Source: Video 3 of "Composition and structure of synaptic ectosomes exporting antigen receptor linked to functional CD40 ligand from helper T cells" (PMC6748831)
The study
The authors place human CD4+ T cells on glass-supported lipid bilayers that stand in for the surface of an antigen-presenting cell, and study which T cell molecules are handled and passed on at the contact, called the immunological synapse (IS).

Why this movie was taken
To follow bilayer CD40, the binding partner of T cell CD40 ligand, live alongside the T cell receptor (TCR) ligand. Imaging is live TIRF microscopy, which only lights up roughly the 200 nm nearest the glass. Columns, left to right: UCHT1-Fab (bilayer-bound anti-CD3ε fragment that engages and stimulates the TCR complex), CD40 (in the bilayer), IRM (interference reflection; dark where a cell is close to the bilayer), and a merge (UCHT1-Fab magenta, CD40 green). The bilayer should also carry unlabelled ICAM-1, an adhesion ligand. The three rows carry no labels and are probably three separate fields with the same treatment. The clock runs 00:00 to 17:14, presumably min:s. Scale bar 5 µm.

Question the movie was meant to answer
How are UCHT1-Fab and CD40 distributed under the T cells over time, and how do the two signals relate to each other and to the contact area?

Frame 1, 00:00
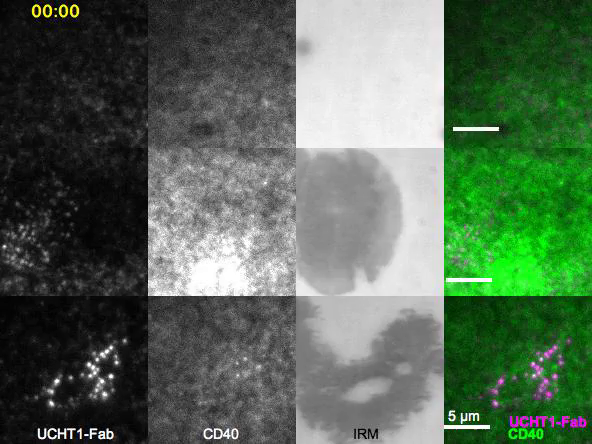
Human CD4+ T cells are meeting a lipid bilayer that stands in for an antigen-presenting cell: UCHT1-Fab engages CD3ε in the TCR complex, ICAM-1 should bind the integrin LFA-1, and mobile CD40 can be captured by T cell CD40L. In other work, ligated TCRs form signalling microclusters that actin flow carries toward the synapse centre, while activated helper cells deliver CD40L to the contact. Free CD40 should diffuse evenly, so local accumulation would report CD40L engagement. The movie tests when and where that happens relative to TCR clusters.

The three fields start at different stages. In the first, no T cell has attached: IRM shows no footprint and both ligands are essentially unclustered. In the second, a T cell has already spread into a broad, nearly continuous contact with many small, dim UCHT1-Fab clusters scattered toward one side, consistent with early TCR engagement. CD40 there is not resolved into clusters; its intense glow extends beyond the contact, so I would not read it as binding. In the third, the T cell makes an irregular, lobed contact with unattached gaps, and brighter TCR clusters lie within it, not yet gathered centrally. A few faint CD40 puncta among them may be the first CD40L engagement.

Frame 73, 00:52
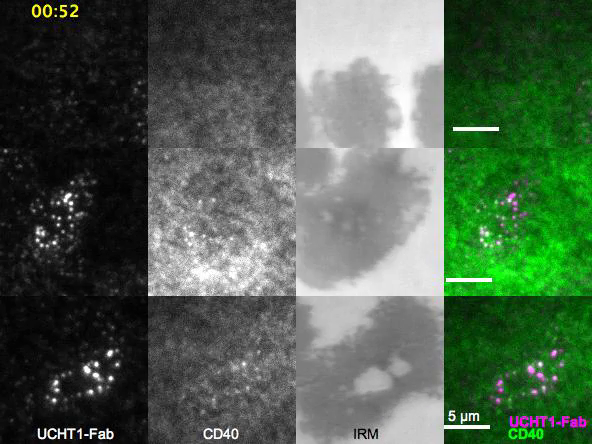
The T cells are consolidating TCR engagement, and CD40 is beginning to gather at some of the same sites. In the second field, scattered dim UCHT1-Fab clusters become fewer, brighter and more interior, consistent with inward actin transport and fusion. From about 00:35, CD40 puncta emerge above the fading background glow, mostly overlapping one group of TCR clusters while neighbouring clusters stay CD40-poor. CD40L is therefore probably being captured or delivered locally, after TCR clustering; such speed would suit CD40L already made, since effector and memory helper cells store it and can bring it to the surface within minutes (PMC3283616). In the third, TCR clusters coalesce into fewer, larger ones around a widening unattached gap, and the faint CD40 puncta flicker but become somewhat more numerous.

In the first field, a cell touches down near 00:40 and spreads to roughly 9 µm across within about 12 s. It has no clear clusters of either ligand yet, whereas an earlier arrival at the field's edge already shows small TCR clusters without evident CD40. Close adhesion alone has thus not visibly concentrated CD40.

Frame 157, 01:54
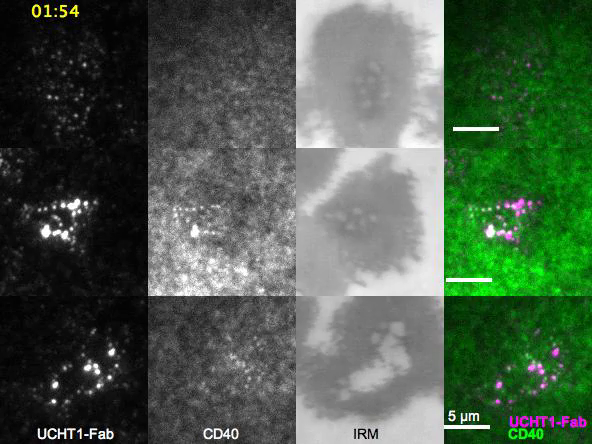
The newly spread T cell in the first field now engages its TCRs while its contact is still growing: small UCHT1-Fab clusters first stand out about 01:10, half a minute after touchdown, and roughly double in number by 01:54, mostly in its inner contact. It has no distinct CD40 puncta more than 70 s after touchdown, supporting TCR clustering before detectable CD40L capture. After peaking near 01:19 at almost 200 µm², its margin draws in and becomes ragged, probably as contraction overtakes actin-driven spreading.

The second T cell's contact contracts more strongly while its TCR clusters merge into brighter patches and two rows, consistent with actomyosin gathering. CD40 stays with a subset: one large patch and a line of puncta are rich in both, but neighbouring bright TCR clusters remain CD40-poor. TCR ligation alone therefore does not set CD40 capture; local CD40L supply may.

In the third, TCR clusters barely move, and faint CD40 puncta become more numerous, overlapping some clusters and flanking others. The unattached gap widens to about 8 µm², yet TCR clusters crowd its rim and are nearly absent inside it. Ligated receptors may hold the membrane down, leaving the gap to fill the hollow between them.

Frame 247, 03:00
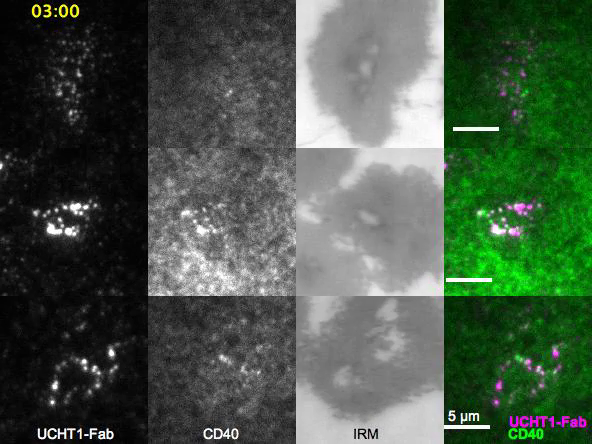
The T cells are drawing TCR clusters into more compact arrangements, and the newest synapse shows its first CD40 capture. In the first field, UCHT1-Fab clusters converge into a narrower column, consistent with inward actin flow. CD40 puncta first flicker there near 02:30 and are seen more regularly from about 02:47, roughly two minutes after touchdown. They lie beside TCR clusters more than on the brightest ones, which supports TCR clustering first and separate recruitment of CD40L.

In the second cell, small separations between membrane and bilayer merge stepwise into one central island by about 03:00, with TCR-rich rows on either side. CD40 stays on the same flank, and its large patch keeps its excess over the surroundings while the background fades, so capture there is maintained. The contact meanwhile shifts away from its neighbour.

In the third, TCR clusters form an open arc and CD40 collects into clearer puncta along the arc's inner stretch. The unattached zone breaks up and partly re-adheres while both sets of clusters persist. TCR clusters still line its remnants rather than lie within them, as expected if ligand bonds keep the membrane close.

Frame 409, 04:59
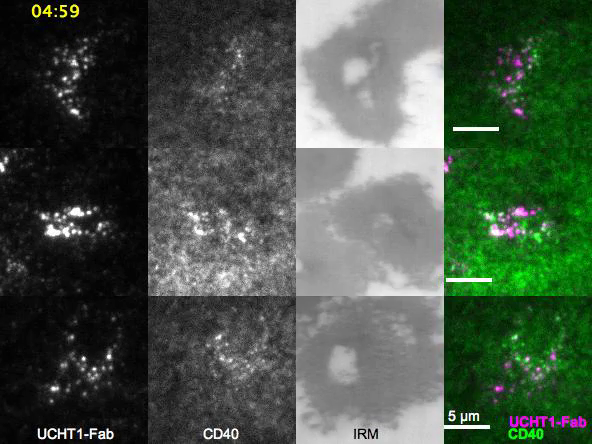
All three T cells are now capturing more CD40, at sites only partly shared with TCR clusters. In the first, UCHT1-Fab clusters brighten while CD40 rises unevenly from about 03:30; after 04:19 a scatter of puncta builds along one flank of the TCR column, mostly beside its brightest clusters. This suggests that CD40L supply lags behind TCR engagement, perhaps through local delivery, although lateral sorting of surface CD40L would look similar. Small separations under this cell also merge into a pocket beside the column, which enlarges from about 04:24.

The second cell adds small TCR clusters at the end opposite its first CD40-rich group by about 03:40, and CD40 puncta appear there at almost the same time, by 03:44. Capture is therefore no longer confined to one flank, and here no lag behind TCR clustering is resolved. Much of the bright upper TCR row stays CD40-poor.

In the third, the TCR arc loosens into more scattered clusters as CD40 puncta form a clearer horseshoe from about 04:19. Its membrane gaps close by 03:40, then reopen in the horseshoe's hollow and shift to another cluster-poor area. Clusters persist around the gaps but are nearly absent inside, so ligand bonds may restrict where the membrane can lift.

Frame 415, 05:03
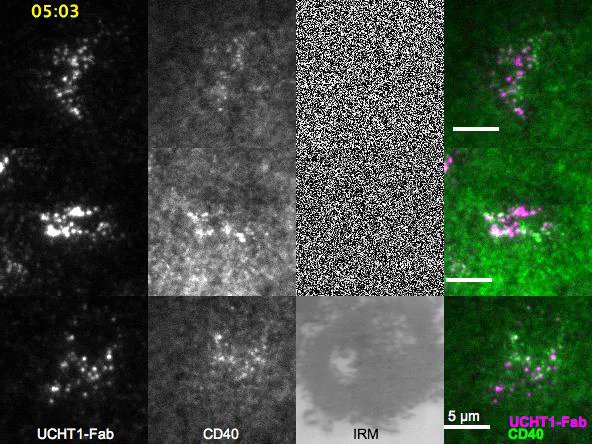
Over these four seconds the T cells keep their TCR clusters and captured CD40 essentially where they were, so both assemblies outlast several seconds rather than being fleeting encounters. In the first two synapses the IRM signal is replaced by noise, which is missing data and not detachment: UCHT1-Fab clusters and CD40 puncta persist there, but contact area cannot be judged at this moment. CD40 in the first cell still lies mostly along one flank of the TCR column, and in the second it still occupies both ends while much of the upper TCR row stays CD40-poor. Small brightness differences are within flicker.

The third T cell does change its contact: its oval unattached gap partly closes into a smaller, ragged crescent, probably as the membrane fluctuates back toward the bilayer. Neighbouring TCR clusters and CD40 puncta hardly move. The gap lies in a cluster-poor area outside the main group, so its closure neither traps nor releases them.

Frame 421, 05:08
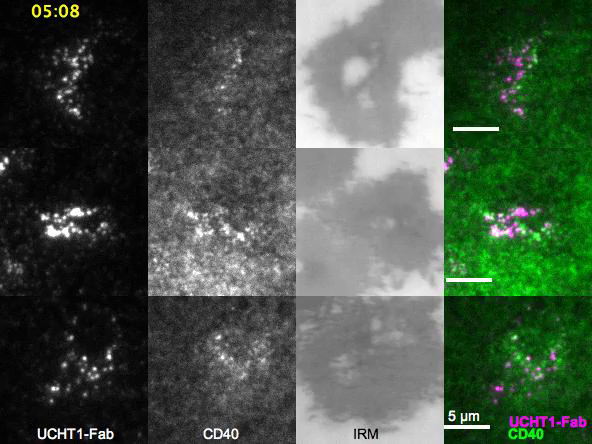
The T cells stay attached and hold both ligand assemblies nearly in place. The returning IRM shows continuous close contact in the first two synapses, confirming that the previous noise was missing data and not detachment.

In the first, a large unattached pocket of about 2.5 µm² sits in a hollow beside the TCR column, with a smaller one near its lower clusters. UCHT1-Fab clusters line the pocket and none is resolved inside it. CD40 puncta lie mostly on the column's opposite flank, where the membrane is close. Close apposition may favour CD40L binding there, but much of the tightly attached area has no CD40 clusters, so adhesion alone is not enough.

The second cell's contact is almost closed, with only a small separation between the TCR-rich rows, smaller than the central island noted earlier. CD40 is still at both ends, its brightness changing only within flicker.

In the third, the membrane gap breaks into fainter patches as another becomes clearer nearer the top of the contact. TCR and CD40 clusters barely shift, suggesting anchoring that outlasts these membrane fluctuations.

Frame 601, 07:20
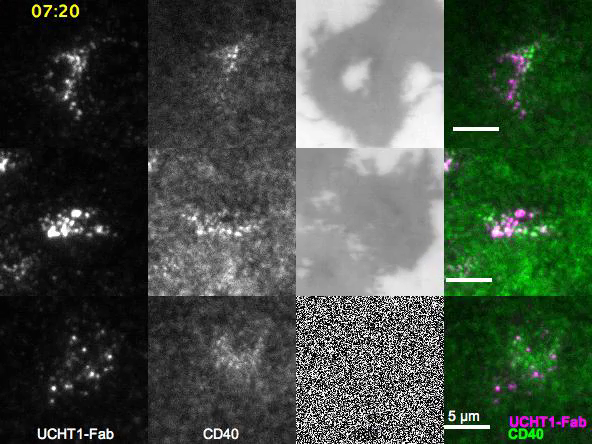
The T cells are sorting captured CD40 and engaged TCRs into neighbouring zones rather than merging them. In the first, UCHT1-Fab clusters tighten into an arc along one side of the persistent unattached pocket, while CD40 puncta line up on the arc's opposite flank by about 06:14, then gather by 07:20 into a brighter group beside its upper end. CD40L complexes therefore move and concentrate locally, probably with actin flow or new delivery.

In the second, the central separation closes and TCR clusters fill the space between the former rows. CD40 remains in a band along the lower row, including its large TCR patch, while the brightest upper cluster still has little.

The third cell seals its gaps by about 05:30, yet TCR clusters remain discrete. Its CD40 forms an open horseshoe about 5 to 6 µm across that begins to draw inward, with many TCR clusters left outside it, so the two ligands overlap less than before. This suggests that CD40L complexes move toward, or are added near, the synapse interior independently of the TCR clusters. IRM at 07:20 is missing data.

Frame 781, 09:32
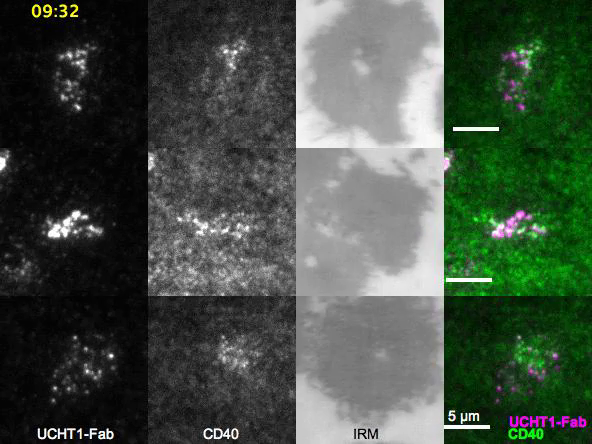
The T cells are now maturing their synapses slowly: contacts become rounder, and TCR and CD40 clusters compact in place but stay only partly mixed. In the first, the unattached pocket shrinks stepwise from about 4 µm² and nearly closes after 08:48. The surrounding TCR clusters go from an arc to a narrow loop around its remnant, and the column shortens from about 10 to 8 µm. CD40 strengthens at the loop's upper end. The membrane can therefore seal without CD40 spreading into the newly attached area, which again argues that local CD40L sets capture.

In the second, TCR clusters pack into a denser, oblique band, probably by continued actin-driven convergence. CD40 follows the lower edge and extends beyond one end, leaving the brightest TCR clusters CD40-poor.

In the third, the CD40 horseshoe closes into a rounder patch of about 4.5 to 5 µm, with many TCR clusters around it and a small gap opening inside it by 09:32. The inward movement of CD40 without the outer TCR clusters suggests that the two assemblies are carried or supplied separately.

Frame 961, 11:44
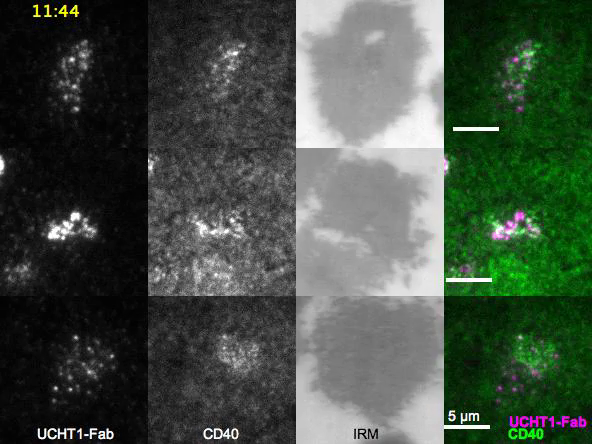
The T cells keep captured CD40 next to engaged TCRs as clusters rearrange inside settled contacts, and the two overlap somewhat more in the first cell only. There, the nearly closed pocket reopens by 09:54, so its sealing was a fluctuation. It then moves about 3 µm to the column's upper end by 11:44, and the TCR loop fills into an oblique column. CD40 stays strongest at the upper end and becomes slightly more evident along that column's flank from about 11:00, suggesting that CD40L complexes are redistributed or newly delivered.

In the second, CD40 beyond the TCR band's end fades by 09:54, leaving CD40 threaded among the clusters while the brightest upper one stays mostly CD40-poor, apart from CD40 puncta at its edge around 09:50 to 10:20. A cleft opens between this cell and its neighbour, touching the band's lower edge without dispersing it.

The third cell seals its gap by 09:54 and keeps a grainy CD40 patch of unchanged size, about 5 µm. TCR clusters there continue to look finer and dimmer, possibly from bleaching, focus or ligand loss, and the outlying ones still lack CD40.

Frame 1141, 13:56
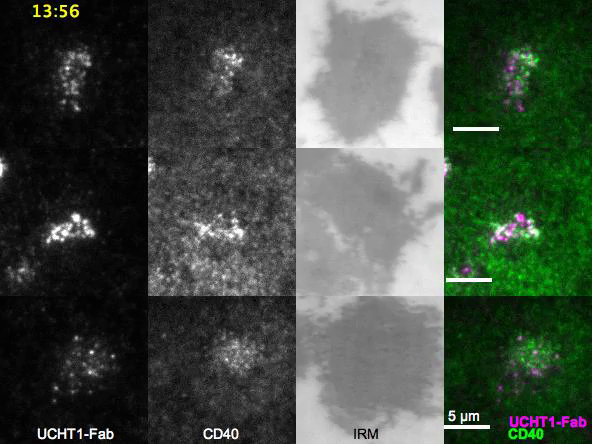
The T cells hold CD40 and engaged TCRs in stable, partly mixed assemblies while the contact edges around them remodel. In the first, the unattached pocket persists to 12:50 and is sealed by 13:12. CD40 stays concentrated at the column's upper end before and after, and between about 12:20 and 12:55 it strengthens along the middle of the column, while the lowest TCR clusters remain CD40-poor. This gain begins before the pocket closes and lies away from it, so local CD40L supply or movement again seems more important than membrane closure. The whole contact then narrows, probably through contraction or a shift from spreading.

The second cell's outline changes most: it rounds up as the cleft from its neighbour widens by 12:28, then extends a lobe alongside that neighbour, leaving a narrow cleft by 13:56. The TCR band barely moves, suggesting that protrusion at the margin is largely uncoupled from the inner assemblies. CD40 now overlaps TCR most at the band's lobe-side end, but still spares the brightest upper cluster.

The third keeps its grainy CD40 patch of about 5 µm, whose centre becomes brighter relative to the surrounding bilayer. CD40L complexes are therefore probably still concentrating inward, while outlying TCR clusters stay dimmer and CD40-poor.

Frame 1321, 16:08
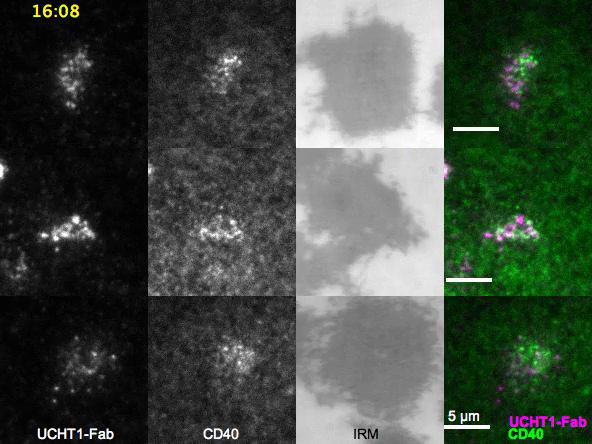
The T cells now hold mature synapses in which the inner TCR and CD40 assemblies keep their places while the contact edge continues to move. The first cell re-spreads from a tapered footprint into a broader, squarer one by 16:08, so its earlier narrowing was reversible. Its TCR column keeps its length of about 7.5 µm, and CD40 remains at the upper end and along the adjacent flank, sparing the lowest clusters.

The second withdraws the lobe noted at 13:56. Its cleft with the neighbour partly closes, then an unattached pocket opens beyond the TCR band's neighbour-side end from about 15:24. A CD40-poor TCR cluster separates slightly at that end, perhaps pulled by local membrane or actin movement, while CD40 stays along the band's lower edge.

The third opens a small central gap at 15:46 and seals it by 16:08 without dispersing its CD40 patch of about 4.5 to 5 µm. Such persistence suggests retention by cytoskeletal or multivalent links, although continued molecular exchange would look the same.

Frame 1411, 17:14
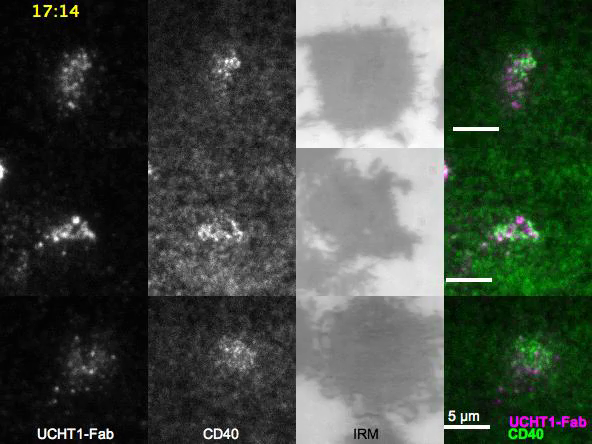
The T cells end the movie with inner receptor assemblies that keep their places but still adjust locally while the contact margins move. In the first, CD40 remains brightest at the TCR column's upper end and continues along its flank, varying only within its earlier flicker; the lowest UCHT1-Fab clusters still lack it. Bound CD40 is therefore being held, or replaced as fast as it is lost.

In the second, the margin farthest from the TCR band retracts and frays from about 16:39. CD40 brightens slightly and extends toward the neighbour-side end, while a CD40-poor TCR cluster drifts farther outward, beside the persisting pocket. The third keeps its CD40 patch of about 4.5 to 5 µm.

Overall, in the one complete landing CD40 capture follows TCR clustering, and in all three cells it stays beside or partly overlapping TCR clusters within a small part of a contact at least about 13 µm across. This fits localised CD40L supply or retention; whether any material has left the T cell cannot be judged while it remains attached.

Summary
Human CD4+ T cells bind bilayer UCHT1-Fab through the TCR complex and, presumably, bilayer CD40 through CD40L. Mobile CD40 should accumulate only where it is held. The first cell shows the order best: it lands near 00:40, spreads within seconds, forms TCR clusters from about 01:10, and shows its first CD40 puncta between 02:30 and 02:47. In the second, TCR clusters are present at 00:00 and CD40 puncta are visible from about 00:35, although background glow may hide earlier capture. The third has both ligands clustered at the start, CD40 only faintly.

By about 05:00 all three cells hold more CD40, beside or among TCR clusters. TCR clusters compact into a column in the first cell and a band in the second, probably through actin-driven transport. In the third, CD40 changes from a horseshoe into a round patch by 09:32 and keeps concentrating toward its centre, while many TCR clusters stay around it. In the last several minutes these assemblies mostly keep their places while contact edges retract and re-spread.

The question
UCHT1-Fab and CD40 both concentrate in a small inner part of each contact, which is about 13 µm across in the first cell late on, and most of the closely attached area holds few clusters of either. They overlap only partly, although CD40 puncta in the later assemblies lie on TCR-positive spots two to three times more often than expected from area. CD40 sits along one flank or end of the TCR assembly (first cell, 05:08 and 17:14), along the band's lower edge (second, 11:44), or in a patch about 5 µm wide among TCR clusters (third, 11:44 and 17:14). Overlap grows in the first cell until about 09:30 to 14:00, plateaus in the second, and declines in the third, where UCHT1-Fab also dims. Distribution is answered clearly for these cells. Order is answered only partly, since one complete landing was followed. The study's companion movie with labelled anti-CD40L agrees: its signal at TCR clusters rises from about 02:00, after they form, and strongly only when CD40 is in the bilayer (one cell each). In this movie CD40L is unlabelled, so the cause is not answered. Transfer is also not answered because the cells stay attached; related bilayer work shows that CD40L-bearing vesicles can be left behind (PMC9203538).

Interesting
1. Some TCR clusters stay CD40-poor for long periods, notably the first cell's lowest clusters and, apart from brief contact with CD40 puncta near 10:00, the second cell's brightest upper cluster. CD40L may be delivered to, or excluded from, particular sites. The observation is fairly secure, since the two channels align within about 0.1 µm; the cause is a guess. Imaging tagged CD40L with vesicle markers would test this.

2. In the first and third cells, TCR clusters line unattached gaps but are nearly absent inside them: for example 0.05 against 0.9 per µm² on the rim in the third cell before 01:54. Neighbouring clusters barely shift as gaps open and seal. Ligand bonds may hold the membrane down so that it lifts only in cluster-poor areas, but lifting could also break bonds. The exclusion is secure; its direction is not. Acute actin disruption, or ligands that can be released on demand, would separate these.

3. In the third cell, CD40 draws inward and concentrates from about 05:00 to 13:00 while many TCR clusters remain outside. CD40L may be delivered centrally or sorted from TCRs. I am moderately sure of the pattern, but it is one cell and UCHT1-Fab fades. Single-molecule tracking of CD40, photobleaching recovery, and detaching cells to see what stays on the bilayer would distinguish movement, exchange and release.

